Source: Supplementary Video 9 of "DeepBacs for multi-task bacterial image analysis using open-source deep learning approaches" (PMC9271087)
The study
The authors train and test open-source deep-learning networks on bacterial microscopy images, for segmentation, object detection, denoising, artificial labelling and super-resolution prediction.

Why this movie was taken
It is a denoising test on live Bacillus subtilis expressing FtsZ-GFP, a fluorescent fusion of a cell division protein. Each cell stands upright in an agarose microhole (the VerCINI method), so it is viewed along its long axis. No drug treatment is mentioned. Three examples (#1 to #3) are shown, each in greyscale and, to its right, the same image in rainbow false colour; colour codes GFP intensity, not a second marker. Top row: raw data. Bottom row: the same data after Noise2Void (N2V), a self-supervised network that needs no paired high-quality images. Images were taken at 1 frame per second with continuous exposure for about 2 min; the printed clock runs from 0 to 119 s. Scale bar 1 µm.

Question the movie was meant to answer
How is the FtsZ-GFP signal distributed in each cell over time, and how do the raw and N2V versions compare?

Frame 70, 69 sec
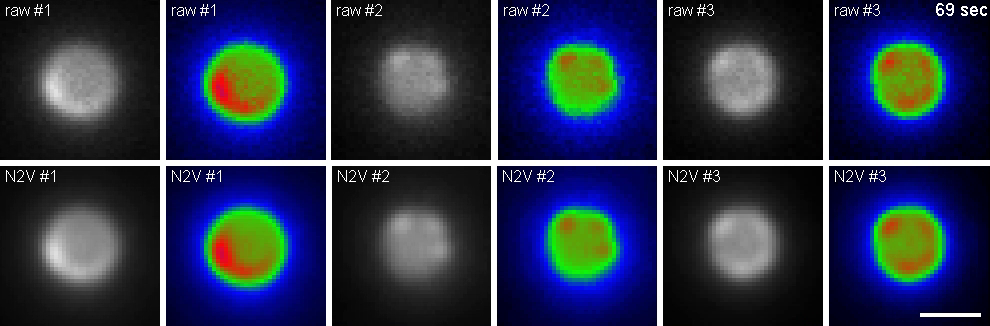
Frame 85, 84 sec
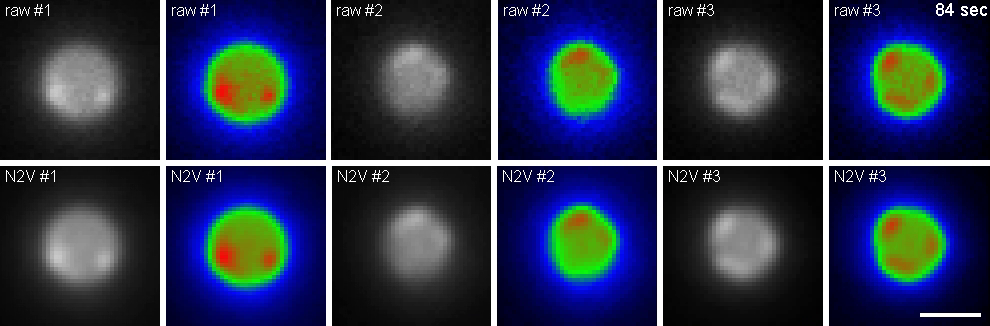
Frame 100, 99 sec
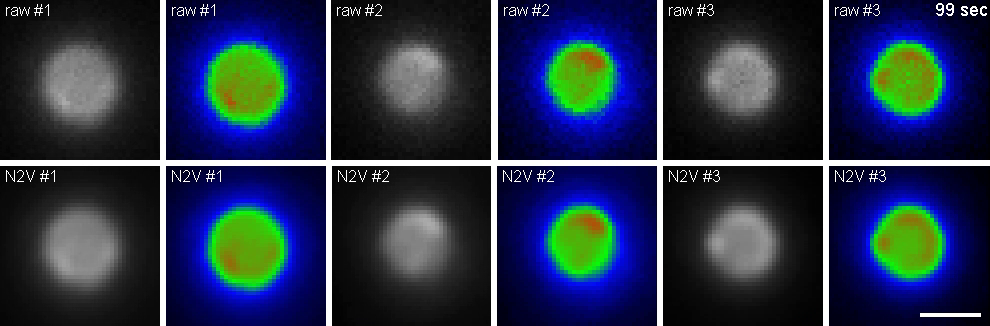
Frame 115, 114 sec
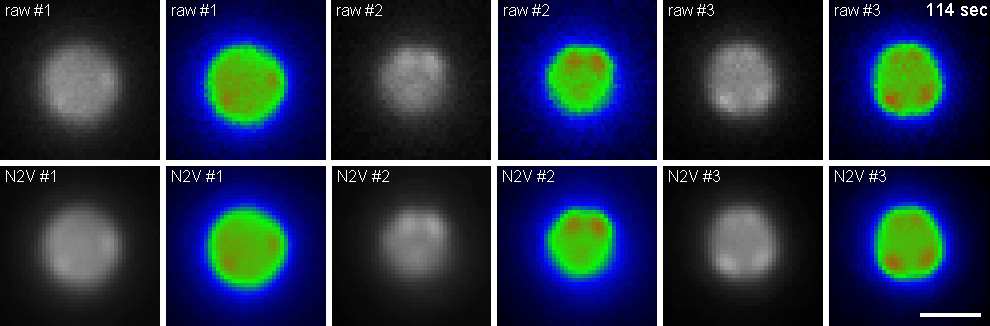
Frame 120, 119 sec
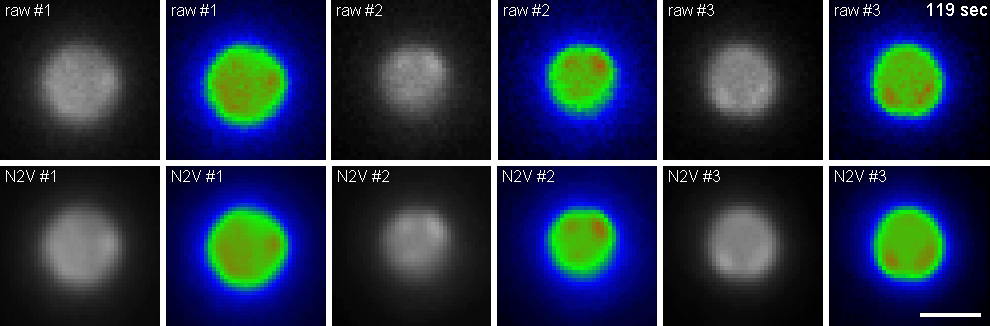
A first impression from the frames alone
A parked FtsZ group seems to send material out in both directions at once. Seen: one group holds its place from about 68 to 88 s and then elongates. From about 95 s a focus slides one way while a weaker arc emerges and advances the other way. By 105 s the two peaks lie on opposite sides of the empty parking place. Known: a treadmilling filament moves one way, set by its polarity. Inference: the parked group may have been an antiparallel bundle with opposing filaments locked together, which then sorted into two groups. That would explain how a group stays still while its filaments remain active. The arc could instead be independent new assembly.

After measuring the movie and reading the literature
FtsZ leaves one way; new patch forms nearby
In one upright bacterium a stationary cluster of the division protein FtsZ releases a spot that travels one way, but the supposed second stream going the other way looks more like a separate patch brightening nearby while the rest of the cluster fades.

FtsZ filaments appear to travel around the division site because they grow at one end and shrink at the other. The first reader saw a stationary group in cell #3 that seemed to send material out both ways, and proposed a locked antiparallel bundle that came apart. Filament polarity, the test this idea needs, cannot be measured in this movie. What can be tested is whether two groups moved outward, and only one did (1 event, 1 cell).

The group sits at 128-136° from 66 to 89 s, up to 30% above the rim average, in raw and denoised panels and after recentring. It elongates and splits at 95 s. One focus then travels from 140° at 90 s to 232° at 111 s, about 40 nm/s early on. By 105 s a second peak lies on the other side of the emptied place.

That second peak seems to slide from 120° to 76°, then turns back to 88°. Overlapping blurred sources can shift a peak without motion, so I timed when each rim position reached half of its rise. From 96° to 32° all brighten together, at 96.6-97.8 s. The same test shows a travelling front on the other side and in cell #1. Simulation puts the limit: outward motion of 2°/s (16 nm/s) or more would have been seen, 1°/s might not. Fits worsen steadily with outward speed. They also speak against my simplest version: drift toward the parking place at 3°/s fits better than a fixed patch (rms 0.0205 against 0.0239). A whole-cell focus change is unlikely.

The best reading is one-way departure, fading of the remainder, and a separate patch about 50° away that does not advance outward. New assembly, and any causal link with the group's dissolution, are inferences from one event.

The source paper uses the movie only for denoising; its figure shows stills from 0-50 s, and the supplements add nothing. The paper behind the raw data already reports immobile filaments and collisions with temporary arrest (PMC8079713). Purified FtsZ bundles stay parallel even with ZapA (PMC6917738), which weakens the antiparallel idea; simulations of B. subtilis rings describe dissolution and replacement of filaments (PMC11473364). No passage read reports two-way release, but the pixels do not show it either. This is ordinary FtsZ dynamics.

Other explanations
(1) Antiparallel bundle sorting into two opposite groups: about 8%. For: peaks on both sides of an emptied site; peak label and lower edge shift outward. Against: no outward front, outward speeds of 16 nm/s or more excluded by timing, all outward speeds fit worse than zero. In vitro FtsZ bundles stay parallel even with ZapA (PMC6917738). Polarity itself is untested.

(2) Colliding, oppositely moving filaments that arrest and later separate, as in the reported collision and temporary arrest (PMC8079713): about 8%. For: a focus shifts 112° to 152° and back to 136° at 56-66 s just after a 172° feature fades. Against: the same absence of a second outward front.

(3) A filament group arriving from lower angle and moving toward the parking place: about 7%. For: best constant-speed fit is +3°/s, the fastest such speed tried, about 24 nm/s; peak drifts 76° to 88°. Against: half-rise slope includes zero.

(4) Cell tilt or focus change brightening the upper right rim: about 5%. For: the brightening is broad. Against: survives recentring; whole-cell intensity stays within about 2.5% of the bleaching fit at 88-119 s.

(5) N2V or display artefact: about 2%. Raw and N2V agree.

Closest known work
Nearest: PMC8079713 (opened; source of the raw data). Same organism, method and 1 frame/s kymographs; reports 35% immobile filaments in nascent rings, frequent collisions with aggregation and temporary arrest, immobile filaments with lifetimes like motile ones, and median speeds of 19-28 nm/s. Left as new: nothing established; a two-way release is not described in the passages read, but is not shown here either. Its kymograph figures and supplements could not be viewed.

PMC6386697 (opened): bidirectional FtsZ movement in vertically held S. pneumoniae, mean 30.5 nm/s, track time 17 s. Differs: species; no splitting in the passages read.

PMC6917738 (opened): in vitro bundles keep parallel polarity with ZapA, against the antiparallel idea.

PMC11473364 (opened): misaligned filaments dissolve and are replaced; compatible with dissolution plus new assembly.

PMC5979038 and PMC7613929 (titles/abstracts only): FtsZ rings in vitro; FtsA, not FtsZ, antiparallel double filaments.

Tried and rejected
- Peak tracking alone: suggests a moving arc (120° to 76°), but overlapping blurred sources can shift a peak, so half-rise timing with moving controls was used.
- Half-rise at 104° and 112°: unusable, the remnant overlaps.
- Fits without a remnant: implausibly wide arcs (sigma about 60°). My first model comparison also set a remnant model against an arc without one; a check repeats it with the remnant in every model.
- Threshold-edge tracking: the lower edge sweeps 102° to 45° at 95-101 s, then retreats to 68° by 113 s; a brightening fixed patch also does this, so it does not decide.
- Strictly fixed patch: not the best fit, so the claim is narrowed to no outward advance.

